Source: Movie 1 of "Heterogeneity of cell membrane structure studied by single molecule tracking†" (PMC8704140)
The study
The authors use total internal reflection fluorescence microscopy (TIRFM), which images the membrane next to the coverslip, to track single membrane proteins in cell lines, primary cells and heart tissue slices. They use the movements as a probe of local membrane viscosity.

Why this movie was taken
It is the cell-line example. A cultured HL1 cardiomyocyte, which natively expresses M2 muscarinic acetylcholine receptors, was labelled with the tight-binding fluorescent ligand Cy3B-telenzepine (about 0.8 labelled receptors per µm²) and imaged live at 33 frames per second, 23 °C. Spots are single labelled receptors, shown in pseudo-colour; the dye bleaches during recording. Single panel; clock in seconds, 0.016 to 29.95 s; scale bar 5 µm. Maps computed from the tracks appear at the end; the last is a checkerboard of squares (apparently 2 × 2 µm), coloured by average lateral diffusion coefficient. In the paper's checkerboards, black marks squares with too few tracks. These maps are not camera images.

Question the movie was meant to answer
How do individual M2 receptors move on the HL1 cell membrane, and how does their mobility compare between regions of the cell?

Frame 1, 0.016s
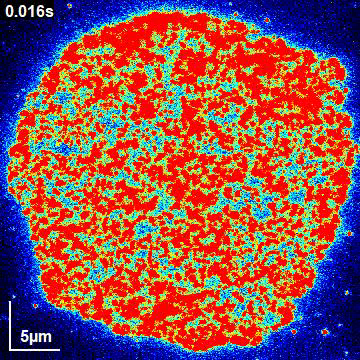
The basal membrane of this HL1 cell, a mouse atrial muscle line, carries M2 muscarinic receptors, seven-helix proteins free in principle to drift within the lipid bilayer. In the heart, acetylcholine from vagal nerves activates M2, which signals through Gi/o proteins to lower cAMP and open GIRK potassium channels, slowing the beat. Here the receptor is mainly a probe: telenzepine is an antagonist, so labelled receptors should be held unactivated while thermal motion carries them. How far each wanders between frames reflects the viscosity of the surrounding lipid and protein, plus any obstacles or tethers.

At the start, the cell is well spread, about 35 µm across, and labelled receptors occupy its whole adherent face, with signal falling off sharply at the cell edge. The few isolated spots outside are probably ligand stuck to the glass. At the quoted 0.8 per µm², some 770 labelled receptors would share this roughly 950 µm² footprint. Yet signal saturates nearly half of it, so the starting density is probably several times higher; HL-1 cells labelled this way averaged 7.5 receptors per µm² in earlier work, where spots were counted directly only below 0.8 per µm² (PMC3605596). Merged patches at such crowding cannot be read as receptor clusters. Signal looks denser toward parts of the margin, which could mean more receptors or closer contact with the glass. One frame cannot show mobility; that needs the same receptors followed over time.

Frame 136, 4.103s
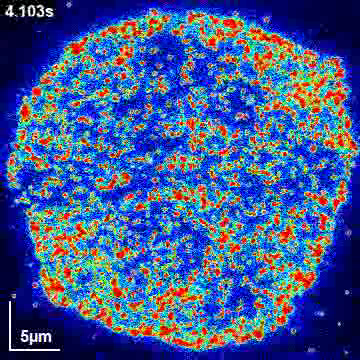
The M2 receptors are probably still in the membrane, but many have lost their fluorescence as Cy3B bleaches. Signal falls steadily across the whole adherent face over 4 s while the cell's outline holds. Internalization normally takes minutes and telenzepine binds tightly, so neither should remove receptors this fast. With fewer lit, the merged mass is breaking into separate spots, many near the size of single receptors.

Inside the cell the pattern of spots rearranges, as expected of drifting receptors, although at this crowding few can be followed individually. Several spots on the bare glass keep their positions, supporting the idea that they are stuck ligand and arguing against stage drift.

Signal persists best along the margin, so the earlier rim enrichment was not only saturation. Closer contact or more receptors could explain it. So could unbleached receptors drifting in from the upper membrane: in other cultured cells imaged this way the centre bleaches most because fresh receptors refill from the unilluminated upper surface (PMC7748802). At roughly 0.1 µm²/s, close to the 0.12–0.13 measured for M2 on both faces of HL-1 cells (PMC7748802), they would travel about 1 µm in 4 s.

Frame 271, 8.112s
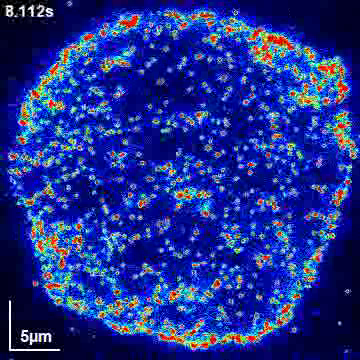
The basal M2 receptors keep losing fluorescence, and the cell interior is now sparse enough to show mostly separate spots, probably single receptors. Their arrangement is reshuffled from one moment to the next, as drift plus bleaching would produce, although linking each receptor to its next position needs the full 33 frames per second. The outline barely changes, so the cell is not retracting.

One group of spots near the cell centre stays in place for the whole 4 s even as its members rearrange. Those receptors may be slowed or confined, or more membrane may lie close to the glass there.

The rim outlasts the interior, narrowing over much of the margin to a band about 1–2 µm wide. That is about as far as unbleached receptors from the upper membrane could diffuse in 8 s, so resupply is plausible. The wider persistent patches at the protruding lobe and the opposite flank fit less well; thin or folded membrane, or weaker illumination than at the centre, could contribute.

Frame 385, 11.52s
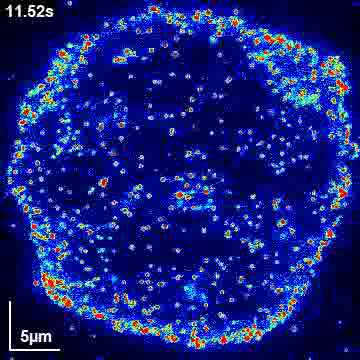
The M2 receptors now separate into a wandering majority and some spots that do not move. Near the cell centre, one bright spot holds its position within a few tenths of a micrometre for the whole 3.4 s while its neighbours rearrange around it. A receptor diffusing freely at the 0.1 µm²/s assumed earlier would typically move over 1 µm in that time, so this one is probably confined or immobile. It could be several receptors held together, receptors trapped in an endocytic pit, or ligand stuck to the glass beneath the cell.

It is not alone: about a dozen fainter spots scattered through the interior also stay put, like those on the bare glass. Most of these are probably stuck ligand, since in earlier work completely immobile spots remained when atropine blocked receptor labelling (PMC3605596).

Bleaching continues to thin the interior, leaving many single receptors well separated and easier to track.

The rim now breaks into separate spots but keeps roughly its width, most of it 1–2 µm. Receptors entering from the upper membrane and bleaching as they move inward would settle into such a steady band, though membrane geometry or uneven illumination could also maintain it. The broad patch at the lobe still needs such a local explanation.

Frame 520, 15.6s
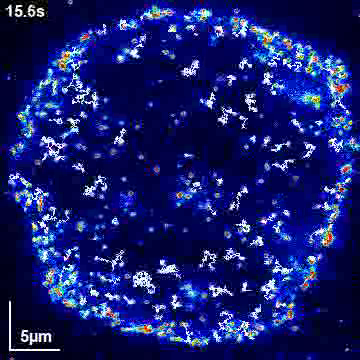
The M2 receptors are wandering through the basal membrane, and computed tracks now drawn over the cell make this visible. Most tracks are tangled, double back on themselves and span about 0.7–2.2 µm, with no shared heading. This favours thermal diffusion over motor-driven transport or a membrane current. Receptors that stay lit for about a second or more during the last few seconds spread at roughly 0.1 µm²/s, so the value assumed earlier holds for this cell. Roughly one in ten to one in four interior spots hardly moves over 0.9 s, with the largest share near the cell centre; these mix stuck ligand with any trapped receptors. Among the mobile ones, compact and stretched tracks occur side by side, but random walks vary this much by chance, so compactness alone does not show confinement.

The bright spot near the cell centre still has not moved and now appears as two adjacent fixed spots. Another 4 s in place makes free diffusion less likely still, without separating a trapped cluster from ligand on the glass.

Bleaching further empties the interior while the rim persists. Tracks already lie within the rim too, about as many within 2.5 µm of the edge as in all the rest of the cell.

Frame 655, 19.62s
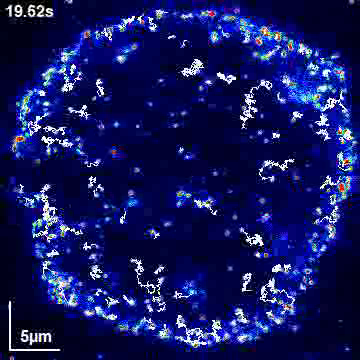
The M2 receptors keep wandering, and bleaching determines which ones can be followed: most interior tracks present 4 s ago have gone and new ones have replaced them. One compact track in the upper interior lasts the whole interval, giving a minimum duration. It stays within about 2 µm, the spread expected at 0.1 µm²/s, so it need not be confined. An arched path to its right spans nearly 5 µm, but it is at least two tracks: a lower one grew upward and met the upper one at about 18 s, so its length does not show an unusually fast receptor.

The rim keeps thinning, yet holds nearly as many tracks as 4 s ago.

Left of the cell centre, a patch brightens over about 3 s, stays in place, then fades to a dim glow within about 0.7 s. Bleaching alone cannot cause brightening; a vesicle carrying labelled receptors nearing the glass, local membrane movement, or receptors briefly gathering could. A track begins beside the patch while it is bright and extends about 1 µm away, so a receptor may have left it. The older central pair remains in place but loses roughly half its brightness, as expected if it holds several dyes that bleach one by one; trapping and stuck ligand both remain possible.

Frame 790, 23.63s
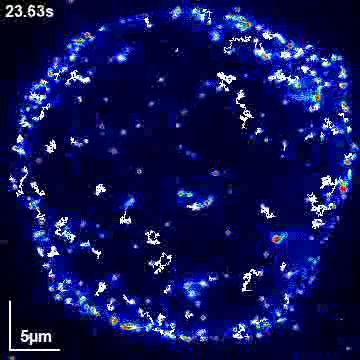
The M2 receptors keep wandering, and tracks lasting several seconds now allow a fairer comparison. One receptor left of centre stays within about 1 µm for about 3 s, while a path in the upper right interior lengthens to about 4 µm. That difference hints at mixed mobility, from local obstacles, transient tethering or membrane composition, but two random walks can differ this much by chance.

In the lower right interior, a spot much brighter than most single receptors emerges over about 1 s and stays lit for the remaining 2.6 s. It creeps about 1 µm with a steady heading and little jitter, whereas a free receptor would make erratic steps nearly that large every second or two. A vesicle carrying several receptors near the membrane, or a cluster attached to something that moves, therefore fits better than free diffusion.

The older central pair is still fixed. Bleaching thins the rim further, but the lobe stays dense.

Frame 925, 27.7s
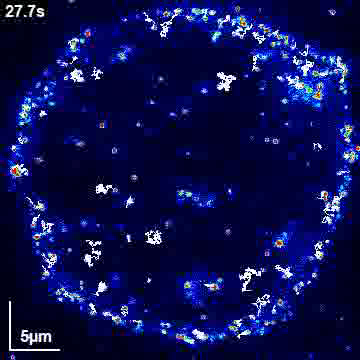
The M2 receptors go on wandering without a shared direction, and the longest tracks now test whether compact ones mean confinement. One receptor left of centre keeps to about 1 µm until about 26.4 s, then ventures roughly another micrometre away by 27.7 s. Permanent tethering is therefore unlikely, unless the track was joined to a neighbour. Release from a temporary trap or chance diffusion could explain it. Another below it fills in a patch under 2 µm wide throughout these 4 s, revisiting the same membrane; that remains compatible with free diffusion.

The unusually bright spot in the lower right interior stays lit and slows, shifting only about 0.5 µm, which favours a slow cluster or a vesicle held near the membrane. A second such spot, in the lower interior, creeps slowly and roughly triples in brightness within about half a second near 26.5 s, more than one receptor's dye should allow; receptors gathering, or a vesicle coming closer to the glass, could do this.

The rim has almost stopped thinning, losing only about a tenth of its signal in 4 s, after halving in about 5 s earlier, and its number of spots is nearly constant. Supply from the upper membrane nearly balancing bleaching would give this plateau. The lobe also stays dense, the long path in the upper right interior ends through bleaching or lost linking, and the older central pair remains fixed.

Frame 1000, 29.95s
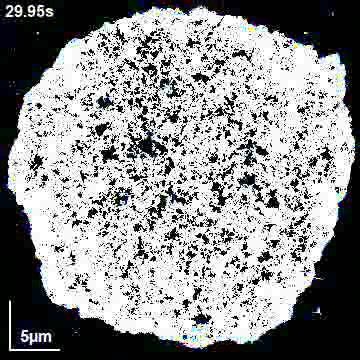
The M2 receptors between them have explored nearly all of the basal membrane: the tracks gathered over the recording, now drawn together, fill the footprint. No large region excluded them, which argues against extensive barriers, though permeable fences or small traps could still slow them. The interior gaps, mostly under 1 µm and at most about 2–3 µm, probably reflect sparse sampling. Coverage is densest at the margin and lobe, where labelled receptors stayed visible longest, so the rim became trackable despite early crowding. Density shows where receptors could be followed, not how fast they moved.

Before this summary, the left-of-centre receptor that ventured out lingered in its new area until about 29.6 s, modestly favouring release from a temporary trap. The compact track below it ended by 28.1 s, probably through bleaching or lost linking, leaving confinement untested. The bright lower-right spot barely moved for about 2 s, strengthening the case for a slow cluster or docked vesicle.

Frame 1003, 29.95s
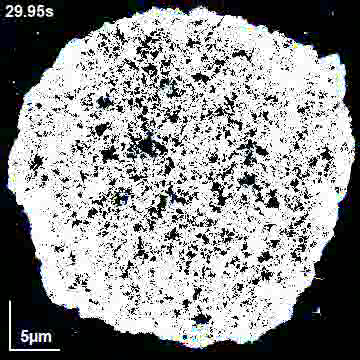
The M2 receptors show no new movement here: the clock is stopped at 29.95 s and the same accumulated tracks stay on display. The map's persistence therefore says nothing about receptors coming to rest.

What it does add is that the tracks collected over the recording end at a sharp, continuous cell edge. That fits receptors confined to the plasma membrane of a cell whose footprint barely shifted in 30 s. The interior gaps still look small and scattered rather than forming a connected barrier. Because the drawn lines have width and overlap, though, coverage is probably overstated, and narrow fences or slow patches could be hidden beneath them. Whether receptors at the rim and lobe move differently from those in the interior remains open, since this map records where receptors were tracked and not their speed.

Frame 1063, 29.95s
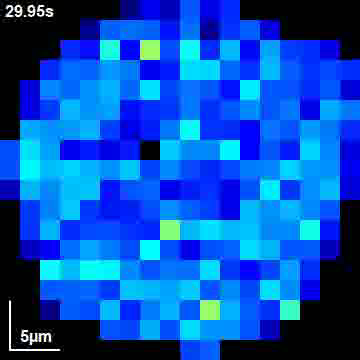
The M2 receptors move at broadly similar rates across the cell: nearly all squares of the final map, which averages diffusion over about 2 µm, fall in the lower third or so of its colour range. Without a colour key, this gives relative mobility only. A few squares stand out as fast but their neighbours do not share it, so chance variation among few tracks, or mislinked receptors, is likelier than fluid islands. Squares near the centre average somewhat slower than those midway to the edge, probably in part because immobile spots made up a larger share there; membrane composition or obstacles could add to this. Otherwise neighbouring interior squares resemble each other no more than chance would give, so faster and slower groups remain tentative.

Many outermost squares are slow. Receptors followed earlier within half a micrometre of the edge moved freely along it but little across it, so confinement by the edge, or membrane curving away from the glass, explains this better than a viscous margin. The lobe is unremarkable, so its dense signal needs no unusual slowing. The one black interior square matches the largest tracking gap: undersampled, not immobile.

A finer map beforehand is speckled below 1 µm; if it shows mobility, averaging hides small-scale differences, including possible traps.

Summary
M2 receptors, held inactive by labelled telenzepine, move through the HL1 basal membrane by what looks like thermal diffusion, so their wandering reports how freely the membrane lets proteins move. At 0.016 s they cover the whole adherent face too densely to follow individually. Cy3B bleaching steadily hides receptors, and by 8–12 s the interior has thinned to mostly separate spots, while a rim about 1–2 µm wide and a patch at the protruding lobe stay bright. From about 23.6 s the rim almost stops fading, as if unbleached receptors arriving from the upper membrane nearly balance bleaching. Such refilling is reported for other cultured cells (PMC7748802) but is not seen directly here. From 15.6 to 29.6 s, tracks drawn over the cell are tangled and share no heading, which argues against motor-driven transport or membrane flow. A minority of spots stays fixed, and two unusually bright ones creep. The footprint barely changes. At 29.95 s, the accumulated tracks fill nearly the whole basal membrane, so no large region excluded receptors, and the final map shows modest mobility differences between squares.

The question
The movie answers this partly. The first half is well supported: the tracks from 15.6 to 29.6 s show undirected wandering, mostly within about 2 µm over seconds. Receptors followed between about 10 and 15.5 s spread at roughly 0.1 µm²/s, close to the 0.12–0.13 µm²/s measured for M2 on HL-1 cells elsewhere (PMC7748802; PMC3605596). The regional comparison is weaker. The final checkerboard at 29.95 s shows broadly similar mobility across the cell, with isolated fast squares, a somewhat slower centre and many slow outermost squares. Immobile spots are a larger share near the centre, which probably lowers its average. Receptors within half a micrometre of the edge move along it but little across it, so edge geometry may account for the slow margin. The single black interior square marks too few tracks, not immobility. Without a colour key or track counts, the map's absolute rates and the significance of single squares cannot be judged, and only one cell is shown.

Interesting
The rim outlasts the interior from 4 s onward and nearly levels off after 23.6 s. Unbleached receptors probably diffuse in from the upper membrane; closer contact or dimmer edge illumination could contribute, but neither alone readily gives a plateau. Confidence is fairly high. Fixing the cell should abolish a diffusion-fed rim, and slower bleaching should widen it.

About a dozen faint spots and a brighter central pair stay fixed from about 10 s to near the end. A bright lower-right spot appears at about 20 s, creeps about 1 µm with a steady heading and then slows; another in the lower interior brightens near 26.5 s. The faint fixed spots are probably ligand on the glass; the bright ones could be receptors in endocytic pits, clusters or vesicles near the membrane. Behaviour unlike free diffusion is fairly certain, identity unknown. Co-imaging clathrin, counting bleaching steps and blocking with unlabelled antagonist before labelling would help.

Left of centre, a patch brightens over about 3 s before about 18.9 s, then fades to a dim glow within about 0.7 s. A vesicle returning previously internalized receptors might have fused and released them. Confidence is low, since local membrane movement would look similar. A membrane dye and a pH-sensitive M2 fusion could separate these.

